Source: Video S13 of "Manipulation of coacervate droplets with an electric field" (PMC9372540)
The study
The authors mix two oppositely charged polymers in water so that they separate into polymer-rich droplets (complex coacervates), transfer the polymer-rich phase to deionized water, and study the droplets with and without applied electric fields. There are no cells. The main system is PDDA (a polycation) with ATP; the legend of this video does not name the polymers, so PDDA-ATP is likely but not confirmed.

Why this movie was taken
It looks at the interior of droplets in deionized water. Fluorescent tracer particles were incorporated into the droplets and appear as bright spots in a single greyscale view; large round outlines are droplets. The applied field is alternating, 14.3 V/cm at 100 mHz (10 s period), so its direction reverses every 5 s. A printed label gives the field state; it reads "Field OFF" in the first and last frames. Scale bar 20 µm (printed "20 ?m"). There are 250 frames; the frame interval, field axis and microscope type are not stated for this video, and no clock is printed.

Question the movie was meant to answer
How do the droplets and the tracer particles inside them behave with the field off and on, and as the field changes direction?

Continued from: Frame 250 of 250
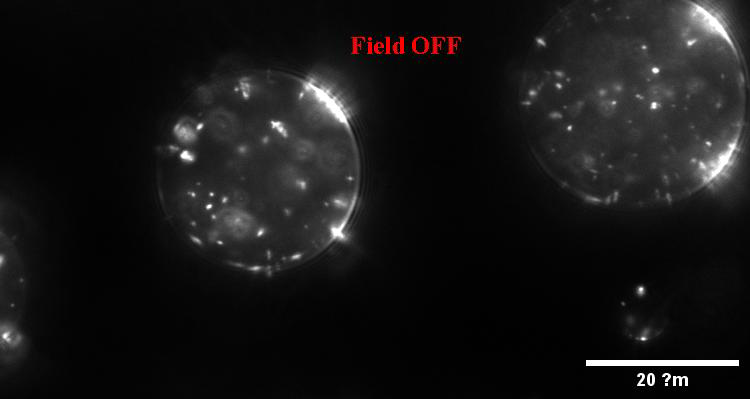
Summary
Each droplet is a charged, liquid coacervate (probably PDDA-ATP), kept round by interfacial tension and viscous enough to hold its tracers still for about a second before the field. With the field on, both droplets drift the same way, and tracers run forward near the interface, turn inward near the leading pole and return through the core at about 25-35 µm/s in the smaller droplet and 30-45 in the larger. Electrical stress at the charged interface probably drives this loop. Drift and circulation reverse together, within about a tenth of a second, at 5, 10 and 15 s. Each reversal gives a 0.2 s kick of 13-18 µm/s, then drift settles at 6-11 and slows to 3-6. Tracer-rich interfacial material gathers at the leading pole; after the second and third reversals it visibly sweeps to the opposite pole as a ring, and probably does so more dimly after the first. Near 18.5 s the field stops, fast drift and circulation end almost at once, and both droplets recoil by 0.5-0.8 µm. A slow opposite circulation follows until the end (about 19.5 s). Both droplets stay round and unmerged throughout.

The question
The movie answers this clearly for direction and partly for mechanism. Before the field, droplets and tracers are essentially still (frames 1 to 16). With it on, droplets drift while core tracers stream oppositely (frames 20-52), and both motions reverse with the field (frames 84, 148, 206). Classical leaky-dielectric drop flow depends on the square of the field and runs between poles and equator (PMC7603096), so it should not reverse; this pole-to-pole flow does, which points to interfacial charge. After switch-off, driven motion collapses within about 0.1 s (frames 238-239), but slow reverse flow follows (frames 241-250), so "off" is not immediately still. The movie does not establish the sign or source of charge, although in the study's DC video PDDA-ATP droplets move along the field, as positive ones would. It cannot separate electrophoresis from water flow or fully resolve the three-dimensional flow. Both droplets also drift slowly sideways during the field (about 15 and 9 µm in all) without reversing, for unknown reasons. Two main droplets and a brief baseline limit generality.

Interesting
1. After switch-off, the interior circulates backward, the tracer ring reopens and droplets creep forward at about 2 µm/s. Gathered material may have lowered interfacial tension, driving Marangoni flow, or a compressed elastic surface layer may be recovering. The motion is fairly certain, the cause a guess. Vary tracer loading, record longer, and compare short-circuited with open electrodes to test for residual field.

2. Some tracer-rich material stays at the interface, shuttling between poles (frames 148-185, 206-213), while other tracers circulate. The interface may trap particles and could sort cargo in protocell models. I am fairly confident of trapping, but not of its cause. Confocal z-stacks, photobleaching and tracers of different charge would test it.

3. Drift roughly halves within half-cycles, while core flow falls by a quarter at most. The kick at each reversal and the recoil at switch-off suggest a water counterflow that lags the field; electrode polarization or ion screening could add. The smaller main droplet and tiny outside ones move faster, whereas larger coacervates move faster in other work (PMC11053090), so height-dependent flow is likely. Measure current and water velocity at several heights, varying frequency and chamber depth.

